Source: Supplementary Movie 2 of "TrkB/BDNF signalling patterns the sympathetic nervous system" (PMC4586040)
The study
The authors film fluorescently labelled neural crest-derived cells in living transverse trunk slices (about 150 µm thick) of chick embryos. Primary sympathetic ganglia form near the dorsal aorta and were already known to relocate dorsally later; the authors study how this happens and what influences it.

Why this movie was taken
It is part of the basic description, with no experimental treatment; the matching figure gives stage HH 27. It opens with a drawn schematic (DRG, dorsal root ganglion; PGN, preganglionic neurons; VR, ventral root; SN, splanchnic nerve; PSG, primary sympathetic ganglion), followed by a single confocal view. Sympathetic ganglion cells carry a cytoplasmic label (yellow) and a nuclear label (purple). The purple patch at upper left is a fiduciary mark placed in the tissue as a reference point. The methods give one image every 5 min; no clock or scale bar is visible in the frames supplied, and whether the live view has the schematic's orientation is not stated.

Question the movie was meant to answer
How do the ganglion cells behave, individually and relative to one another, and does their position change relative to the reference mark?

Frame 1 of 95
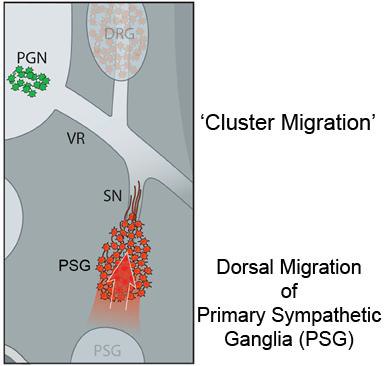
Sympathetic ganglia are built by trunk neural crest cells that, as known from earlier work, leave the dorsal neural tube, travel ventrally and gather near the dorsal aorta, where aortic signals such as BMPs push them toward a noradrenergic neuronal fate. These primary ganglia later shift dorsally, toward the spinal nerves, to form the definitive chain. Their central input comes from preganglionic neurons in the spinal cord, whose axons leave through the ventral root; the sensory neurons of the dorsal root ganglion share the same crest origin.

The opening drawing sets out the authors' interpretation: the ganglion cells leave a faint ventral starting position and advance together toward the splanchnic nerve, with fine processes entering it ahead of the cell bodies. A compact group could move because its cells crawl while holding on to one another, probably through cadherins, or because single cells travel independently, or because growth of surrounding tissue carries the ganglion passively. Following labelled cytoplasm and nuclei against a tissue reference mark can help separate these possibilities.

No living cells appear yet, so the arrow and the title "Cluster Migration" are claims to test. The actual shape, cohesion and motility of the ganglion are still unknown here.

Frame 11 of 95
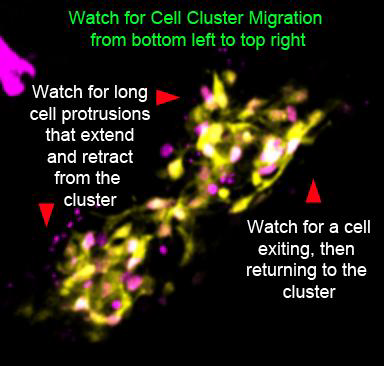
The living ganglion is a loose, elongated network of cells rather than the solid ball of the drawing. Two denser groups are joined by a narrow bridge of spindle-shaped cells and thin cytoplasmic strands, so contacts through processes could help hold the ganglion together, although label alone cannot show adhesion. The dark gaps inside need not be empty: crest labelling in chick is usually mosaic, so unlabelled ganglion cells or other tissue probably fill some of them.

Cell shape varies with place. Along the flank of the group the caption names as leading, cells are stretched along the ganglion's long axis, as crawling or process-bearing young neurons would be. Just off the opposite edge lie a nucleus without obvious cytoplasm and a teardrop-shaped cell whose thin taper points back at the group. Small specks with nuclear label alone may be fragments of dying cells.

The view is a single time point held under its captions, so it shows arrangement and no motion. The captioned advance, protrusion cycling and cell return remain to be seen.

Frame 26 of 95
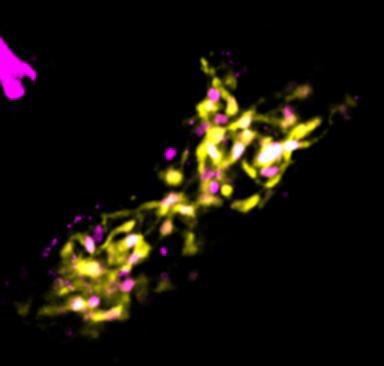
The ganglion cells are remodelling their shapes and contacts, while the two groups stay joined by their bridge. Motion starts with this frame, which lies one time step before the captioned still, so changes have to be read from here to the still.

Read in that order, protrusions at the edge of the leading group are being withdrawn. A cell here has a long, bent process, with detached-looking cytoplasm beyond it that may be its continuation outside the focal plane; about five minutes later only a short, pointed process remains. Such probing is probably driven by actin, with microtubules supporting the longer shaft. Nearby, an outlying cell that is round here becomes a teardrop with a thin taper toward the group, so it is polarising toward its neighbours rather than letting go of them.

Along the opposite flank, short, separated cells become longer and more closely joined, while the ring of cells in the trailing group rearranges. Cells can thus change shape and probably neighbours without the ganglion dispersing, which suggests that their attachments are adjustable rather than fixed.

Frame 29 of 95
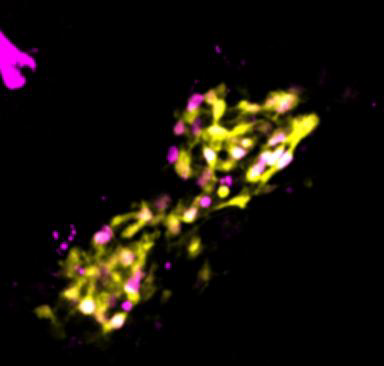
Strayed cells are being drawn back and the ganglion is tightening. The rounded outlying cell sends out a taper toward the leading group, which lengthens into a slender process reaching the group's edge; the cell body then follows and lies against the edge. This order suggests that the process found neighbours or matrix, held on, and actomyosin contraction pulled the body in. A chemoattractant from the group could also have guided it. A rounded outlier is therefore not necessarily a lost or dividing cell: it can polarise again within five minutes.

At the group's outer edge, the projecting column of cells and its long, bent process shorten and fold back, so protrusions here are temporary. Several trailing-group nuclei meanwhile shift toward the bridge, probably helping to compact the ganglion.

All this takes about 15 minutes at the stated interval, too fast for growth to explain the individual shape changes. The reference mark itself is moving forward in view, more than the labelled cells do, so the leading group shows no advance relative to it.

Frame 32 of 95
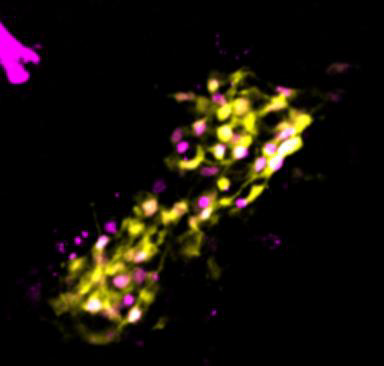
Cells are trading places and reversing polarity inside a ganglion that keeps its overall form. At the bridge, a spindle cell first points a long taper toward the trailing group. It then shortens, sends a process toward the leading group and ends stretched along that group's flank. Meanwhile a nucleus slips steadily past a nearly stationary round neighbour to this cell's rear, so individual cells take different paths and contacts probably break and re-form.

Within the leading group, a branched cell withdraws its arms and rounds up, while a long strand crossing the group appears and is gone five minutes later, though it could have left focus. An edge cell curls around a dark space, perhaps an unlabelled neighbour.

The earlier tightening is not sustained: cells now project from the leading group's edge. Even so, this group makes no clear net advance relative to the mark, so vigorous motility is still mostly exchange rather than directed travel.

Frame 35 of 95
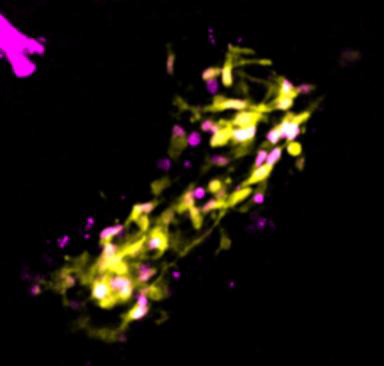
The leading group now sends individual cells and processes ahead of itself, its clearest forward step so far. One branched cell extends a process past the group's front, becomes teardrop-shaped, and its body seems to follow several nuclear widths in about 10 minutes. By the end, long, bent processes probe beyond it. An outlying cell also appears to elongate and jump forward, though its identity is less certain.

Relative to the reference mark, the front reaches further while the trailing edge and most flank nuclei hardly advance. The ganglion is therefore stretching through uneven motility rather than moving as a unit; passive carriage by tissue should move neighbours together.

Cohesion continues behind the front. The curled edge cell straightens, then shortens against the leading group's core, probably by contracting on adhesive contacts. A round cell also emerges beside the flank; rounding could mean detachment or preparation for division, but no division is visible.

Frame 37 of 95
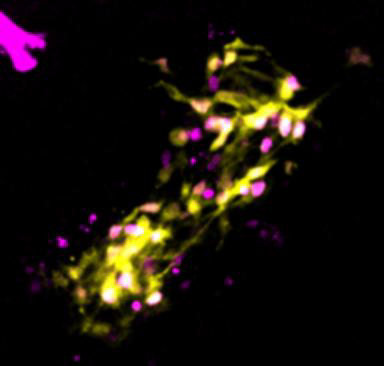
Cells at the ganglion's front are now pulling their bodies up behind processes they have already extended. The front cell's body shortens and comes to lie just behind its bent tip, which itself gains little distance from the group. Along the side facing the reference mark, a process lengthens outward, and what is probably the same cell's nucleus slides toward its base over about 10 minutes. In other migrating neurons, microtubule motors and actomyosin move the nucleus this way; that is probably the mechanism here.

Direction is still being chosen cell by cell: a nearby outlying cell swings its process from forward to sideways.

Cohesion is uneven. A gap opens in the opposite flank between a lone nucleus and the spindle cells near the bridge, though thin strands still span it. The round cell beside this flank dims and disappears without visibly dividing, perhaps by leaving focus. Relative to the mark, the ganglion as a whole still makes no clear advance.

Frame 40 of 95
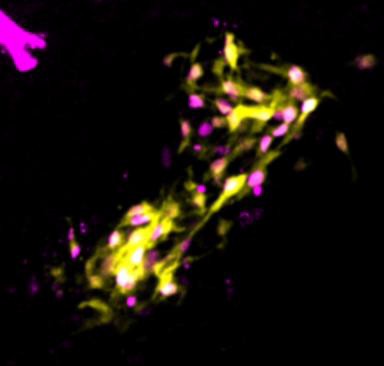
Trailing-group cells are now catching up: three bright nuclei move steadily toward the bridge over about 15 minutes, by roughly one to two nuclear widths, while the reference mark and a round nucleus at their rear barely shift. This unequal movement argues for active crawling over passive carriage. The front gains little, so the rear gathers in without clear net advance; a hooked process still lingers behind.

In the leading group, the cell probing toward the mark withdraws that process and turns; its body moves up to the front. The foremost cell briefly becomes a knob on a thin stalk, then a spindle, as if its contents redistribute along a held process.

On the opposite flank, an edge cell reaches the front corner and then shows a long rear process, while another strand spans much of the gap noted earlier. Bridge spindles also shorten into a teardrop still tethered to the trailing group; such tethers may preserve cohesion. It is not absolute: near that corner, an outlying cell extends a process away and its body seems to follow.

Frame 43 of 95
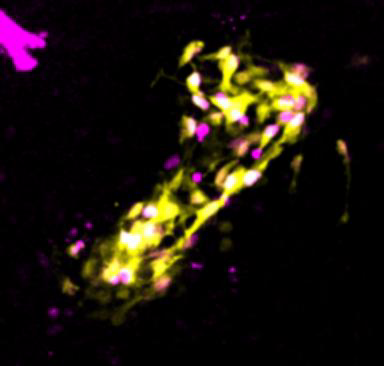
The ganglion is closing up around its bridge while its front gives a little ground. Trailing-group cells push pointed extensions toward the leading group, and spindles along the bridge line up nose-to-tail into a nearly continuous strand. Overall brightening exaggerates the filling-in, but the new contacts suggest that followers use neighbours as a track.

At the front, the foremost cell becomes a teardrop with a stalk back into the group, and the cell with the hooked process shifts along that arc until it sits beside it: another stray recovered, probably by pulling on an attached process. The corner cell abruptly retreats into the flank, while a fine forked process newly probes toward the mark.

Beyond that corner, the departing outlier roughly doubles its rearward process, which ends in a growth-cone-like swelling, yet its body stays put. A nearby cell points the same way, perhaps following a shared cue. Relative to the mark, there is still no clear net advance.

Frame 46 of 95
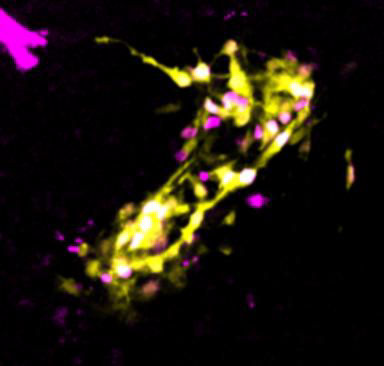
A cell on the side of the leading group facing the mark turns a tentative probe into a commitment. Its forked process thickens, then loses the fork and lengthens by several nuclear widths in about 15 minutes, ending in a small growth-cone-like swelling. Meanwhile its body slides up to the group's outer edge and becomes a teardrop. Stable adhesion probably favoured one branch, letting microtubules enter and carry the body forward. Earlier probes on this side were withdrawn, so most seem exploratory.

Beyond the opposite corner, the outlier's body first moves along its rearward process, which then shortens as a new process points forward. Its course is therefore reversible. The recovered stray beside the foremost cell narrows to a spindle and then disappears, leaving only a spike on its round neighbour; it may have drawn back into the group or left focus. The foremost teardrop cell itself remains, broad and rooted in the group.

Behind these explorers, thin parallel strands still bridge the two groups, and flank nuclei edge forward toward the leading group. The group's main front makes no clear net advance, so individual exploration still outpaces collective movement.

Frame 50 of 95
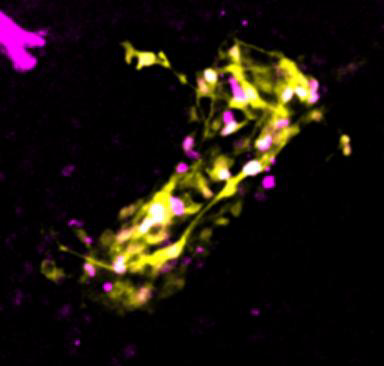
A single cell has now carried its body out of the ganglion's leading group while a thread behind it apparently keeps it attached. The explorer facing the mark first parts from its round neighbour as its leading process thickens; its body then jumps several nuclear widths along that process within about five minutes. The tip pulls back, and the front becomes blunt and branched, with a beaded tail reaching the group's edge. This bout-like movement suggests that adhesion held the process while actomyosin drove the body forward. The renewed branching is probably steering, and the tail could allow later recall.

Cells elsewhere move differently. A spindle nucleus slides back along the opposite flank toward the bridge until it abuts or overlaps another, and a trailing cell throws a long process away from the leading group. Beside the flank, a nuclear-labelled body turns granular, then compact with satellite specks; it may be dying, and no daughters separate. The group's main front still makes no clear advance relative to the mark.

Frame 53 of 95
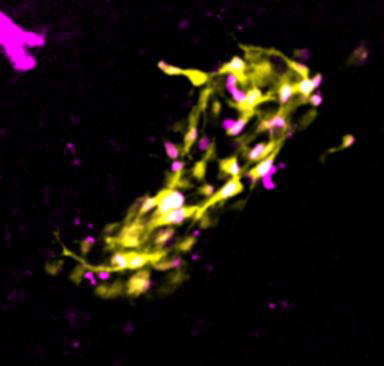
The cell that had left the leading group is being recalled, which supports the idea that its tail kept it connected. Within about five minutes its branched front is lost and the tail becomes a thick, continuous strand. The outer body then narrows while cytoplasm collects in a swelling at the group's edge. Loss of front adhesion plus actomyosin contraction through the held tail would explain this, though the swelling could include a neighbour.

Beside its attachment, another cell stretches between the leading group and the bridge. Its nucleus slides back by several nuclear widths, mostly in the last five minutes, so neighbours move independently. Across the bridge, the two overlapping nuclei separate, one entering the spindle's cytoplasm; passing is likelier than division, but overlap hides the details.

At the rear, bright nuclei gather toward the bridge even as one cell's outward process bends and forks. The flank outlier again reaches toward the group. Exchange and recall still dominate: the front makes no clear advance relative to the mark.

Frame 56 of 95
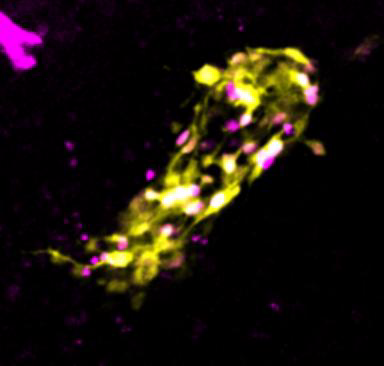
The ganglion is reclaiming its strays from both sides, leaving it more compact. The recalled explorer facing the mark completes its return: its outer part empties into the swelling within about five minutes, then the cell rounds up against the leading group. The swelling was therefore probably its own cytoplasm. On the opposite flank, the outlier's body jumps toward the group in about five minutes, and a process then joins it to the flank, as if actomyosin hauled the body along an anchored extension.

Inside, traffic still runs both ways. One leading-group nucleus slides back along that flank while another edges forward to meet it, and two nuclei near the mark-facing flank part, one moving forward, one outward. A curved central nucleus resolves into two with unequal cytoplasmic label, suggesting overlapping neighbours rather than daughters.

Recall is not universal: the rearmost cell's forked process straightens outward and thickens. The front withdraws a fine process and makes no clear advance relative to the mark.

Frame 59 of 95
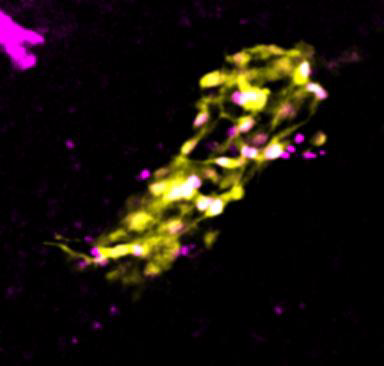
The ganglion recovers one stray more securely than the other. The recalled cell facing the reference mark flattens against the leading group, but the opposite outlier briefly sends a process outward, loses its visible link to the flank and rounds up. Its recall was therefore only provisional.

Between that outlier and the flank, a scatter of compact bodies with nuclear label alone appears within about 10 minutes. This probably reflects a dying cell breaking up, though its source is uncertain and nearby cells keep moving.

One flank nucleus leaves its bright neighbour and slides inward, while a bridge teardrop reorients into a spindle spanning the gap, making a new cross-link. Along the mark-facing flank, a nucleus jumps forward within five minutes while its former partner stays behind and stretches.

At the rear, nuclei move toward the bridge and the outward process partly retracts, reversing its earlier extension. Relative to the mark, the front still makes no clear advance.

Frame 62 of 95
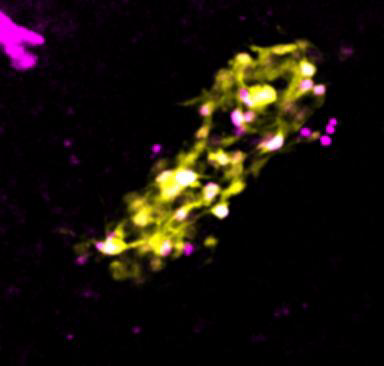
The leading group is drawing cells inward. The nucleus that left its bright flank neighbour keeps going, crossing several nuclear widths in 15 minutes to settle beside a nearly stationary nucleus in the core. Along the mark-facing flank, the nucleus left behind earlier now closes much of the gap to its former partner, beside which a new fine process probes outward.

At the opposite corner, one elongated nuclear profile resolves into two similar nuclei within five minutes, which stay close. Sympathetic neuroblasts in chick do proliferate while expressing neuronal markers (PMC1805739), so a division would not be surprising, but two touching nuclei already lay at this corner 5 to 10 minutes before they merged into one profile. Two neighbours that overlap and part again are therefore the better reading, and no condensed division figure is seen.

The rounded outlier shrinks to a small remnant, perhaps dying or leaving focus. The nearby nuclear-label bodies shift outward together, possibly carried by an unlabelled phagocyte.

At the rear, the forked process is withdrawn and its cell rounds up, leaving the ganglion slightly shorter without clear frontal advance.

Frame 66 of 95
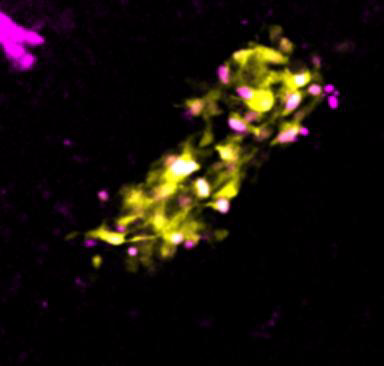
The ganglion is loosening again, with cells leaving its core as others probe from both ends. Of two overlapping nuclei beside a bright core cell, one apparently moves to the mark-facing flank, fastest in the last five minutes, while the other stays put, so core contacts also release. Nearby, the fine process seen earlier lengthens and its nucleus follows outward; at the front, a process is succeeded by dim cell bodies just beyond the edge, a local step by a few cells.

The paired corner nuclei part: the outer one stays rounded at the corner while the inner stretches back into the group. Going separate ways like this fits neighbours exchanging contacts.

The nuclear-label bodies now end against flank and corner cells, one meeting an elongated cell that also shifts forward. Engulfment is possible, but contact alone cannot show it.

At the rear, the rounded cell re-extends and partly withdraws a long process, so its recall was temporary. A nuclear-labelled body nearby moves steadily away. The ganglion still makes no clear net advance.

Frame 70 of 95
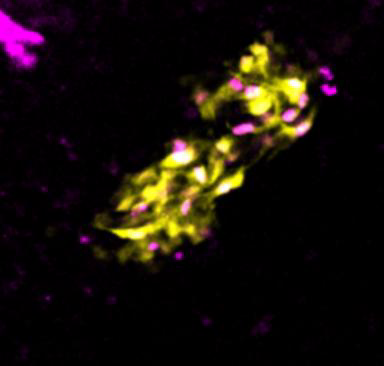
The ganglion is gathering inward from both ends. Several trailing-group nuclei move toward the bridge relative to the nearly still reference mark; one apparently advances two or three nuclear widths. A small nuclear-labelled body moves out of the group meanwhile, so uniform tissue carriage cannot explain both. The rearmost cell withdraws its outward process and slides inward as a long spindle, probably reeled in on adhesions to neighbours. On the opposite flank, another nucleus moves forward and its cell stretches toward the leading group.

The front meanwhile gives back about one nuclear width, and nuclei at its corner move back with it. An arched front cell resolves into rounded bodies on stalks within five minutes, the mark-facing nucleus that had moved outward returns to the core, and the outer nucleus of the corner pair turns inward. With the rear advancing as the front retreats, shortening of the whole group, by contraction or by mutual attraction, fits better than travel in one direction. A broad cell on the mark-facing side draws away from the bridge, opening a gap there.

At the corner, a flank cell elongates forward over the nuclear-labelled body, which ceases to be separately visible. Engulfment is plausible, but overlap remains possible.

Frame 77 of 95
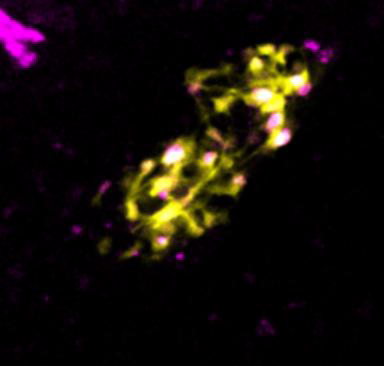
The two groups stay joined by contacts that form and fail within minutes. The broad cell on the leading group's mark-facing side becomes a teardrop and extends a stalk across the widening gap. The stalk reaches a bridge cell and thickens within about 15 minutes, then is largely lost as the body rounds back toward its own group. Tension probably outlasted a weak adhesion, though voluntary release is also possible; faint strands span the gap again afterward.

On the opposite flank, the elongated bridge nucleus slides outward and turns to stack with flank nuclei. Another nucleus appears on the connecting strand and joins them five minutes later, suggesting that established processes can serve as tracks. At the rear, the reeled-in spindle loses its trailing taper and moves further inward, mostly in one quick step, while small cell pieces remain outside.

The nuclear-label pair rounds the front corner and one body becomes granular, consistent with dying material being carried. Relative to the still mark, the front dips slightly, then recovers, while the rear edge advances by one to two nuclear widths, so the ganglion keeps shortening from behind.

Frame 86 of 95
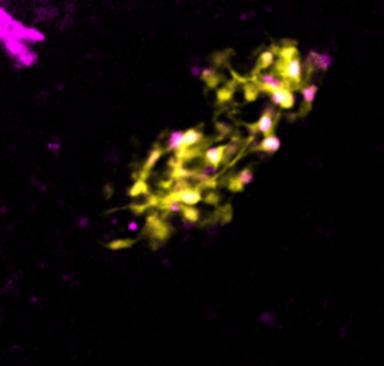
The ganglion keeps rewiring the link between its two groups without moving as a whole. The forward flank nucleus's cell first sends a curved process beneath the dark gap, then ends as a teardrop reaching across the neck. Its rear neighbour rounds up, while a trailing-group strand now runs straight toward that flank. Cross-links thus replace one another, probably as actin-driven probes find new adhesions and older contacts let go.

In the leading group, a thick strand spanning to the mark-facing side thins into branches beside rounded bodies. A nucleus emerging beside the opposite flank moves forward about two nuclear widths, fastest within one five-minute step. A bright trailing-group nucleus stretches, then resolves into two with unequal cytoplasmic label, favouring overlapping neighbours over division.

Recovery at the rear was again incomplete: one cell shifts outward, rounds, then stretches into a spindle within five minutes, while a fine process persists nearby. Relative to the still mark, the front makes no clear advance.

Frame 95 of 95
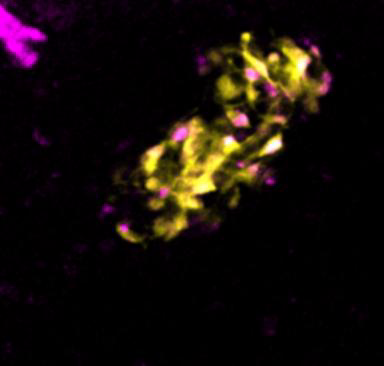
The ganglion reinforces its link while cells still move independently along it. The bridge cell that had reached across the neck now brings its nucleus after its process, about two nuclear widths toward the mark-facing side. Its rear neighbour changes shape almost in place. Meanwhile the thin strand from the trailing group thickens, then broadens, probably as cells or processes join an adhesive track.

In the leading group, a rounded cell tapers into a long stalk probing past the front. The tip then draws back to a knob as the body becomes a spindle further forward, consistent with actomyosin pulling against a held process.

The rear stray meets a compact body carrying nuclear label alone. The two are separate for about half an hour, then close the gap within five minutes and stay together for at least 20 minutes, while the cell extends a process back toward the ganglion without clearly rejoining. The spot is thus not simply the stray's own nucleus appearing; adhesion or engulfment of a dying fragment is possible, but only contact is visible.

The trailing edge gathers inward, but the front makes no clear advance relative to the mark. Together with the earlier behaviour, this supports a cohesive ganglion with exploration and recall that is drawn together from its rear, more strongly than uniform travel of the whole cluster.

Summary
Sympathetic ganglion cells form a loose, two-part network linked by spindle cells and strands. Cells repeatedly probe, move the nucleus along a held process, then commit, turn or are recalled; shapes change within 5–15 minutes. Frames 11–25 hold one captioned still, which recurs as frame 27, so the moving series is frames 26–95, about 5 h 45 min at the stated interval. One cell left the leading group on a tail (frames 46–50) and was back within about 30 minutes (frame 56). Cells also crossed the core (59–62), and links between groups formed and failed (77–95).

The ganglion shortens mainly from behind. Over frames 41–95 (4.5 h), the front gains only about one nuclear width, while the rear edge of the main body advances about eight and the centre of the labelled area three to four; the ganglion loses about a quarter of its length. The front's course is not steady: it creeps forward to about frame 62, gives back about one nuclear width by frame 74, then regains it. Adhesion and actomyosin tension probably drive the gathering; neither was imaged.

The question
Partly answered. Individually, the cells are highly motile and follow different, often reversing paths (frames 32–37, 50–62). Collectively, they stay together: contacts are exchanged, and several strays return (26–29, 53–56), although an outlier shrinks to a remnant (62) and a rear stray has not clearly rejoined by frame 95. No convincing division was seen.

Position does change relative to the mark, but unevenly. The mark itself shifts forward until about frame 41, by roughly twice as much as faint debris in the surrounding tissue, so the early comparison is unreliable. After that, mark and debris are both nearly still, and passive carriage cannot explain a rear that advances about eight times as far as the front. Collective forward redistribution is supported; uniform translation of the whole cluster is not. Loss of some rear cells from focus could contribute. Without stated orientation, I cannot call this movement dorsal, and entry into the splanchnic nerve is not visible.

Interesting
1. The rear closes on a slowly advancing, wavering front (frames 41–95). The front may be anchored or waiting while followers respond to attraction or tension. I am fairly sure of the shortening, unsure of its cause. Track nuclei in three dimensions, then cut the bridge by laser or inhibit N-cadherin or ROCK.

2. Cell bodies move in jumps along processes already extended (frames 37, 49, 54, 95), resembling nuclear movement in other migrating neurons. I am fairly confident of the sequence, not the motors. Image centrosomes, microtubules and myosin at shorter intervals, and inhibit dynein or myosin II.

3. Bodies with nuclear label alone appear beside the flank, turn granular or scatter, move together and meet ganglion cells (frames 45–77); another joins a rear stray and stays with it (91–95). They may be dying cells carried by unlabelled phagocytes or engulfed by neighbours. I have moderate confidence in death, low confidence in engulfment. Combine a caspase reporter or annexin V with macrophage and glial labels and full image stacks.

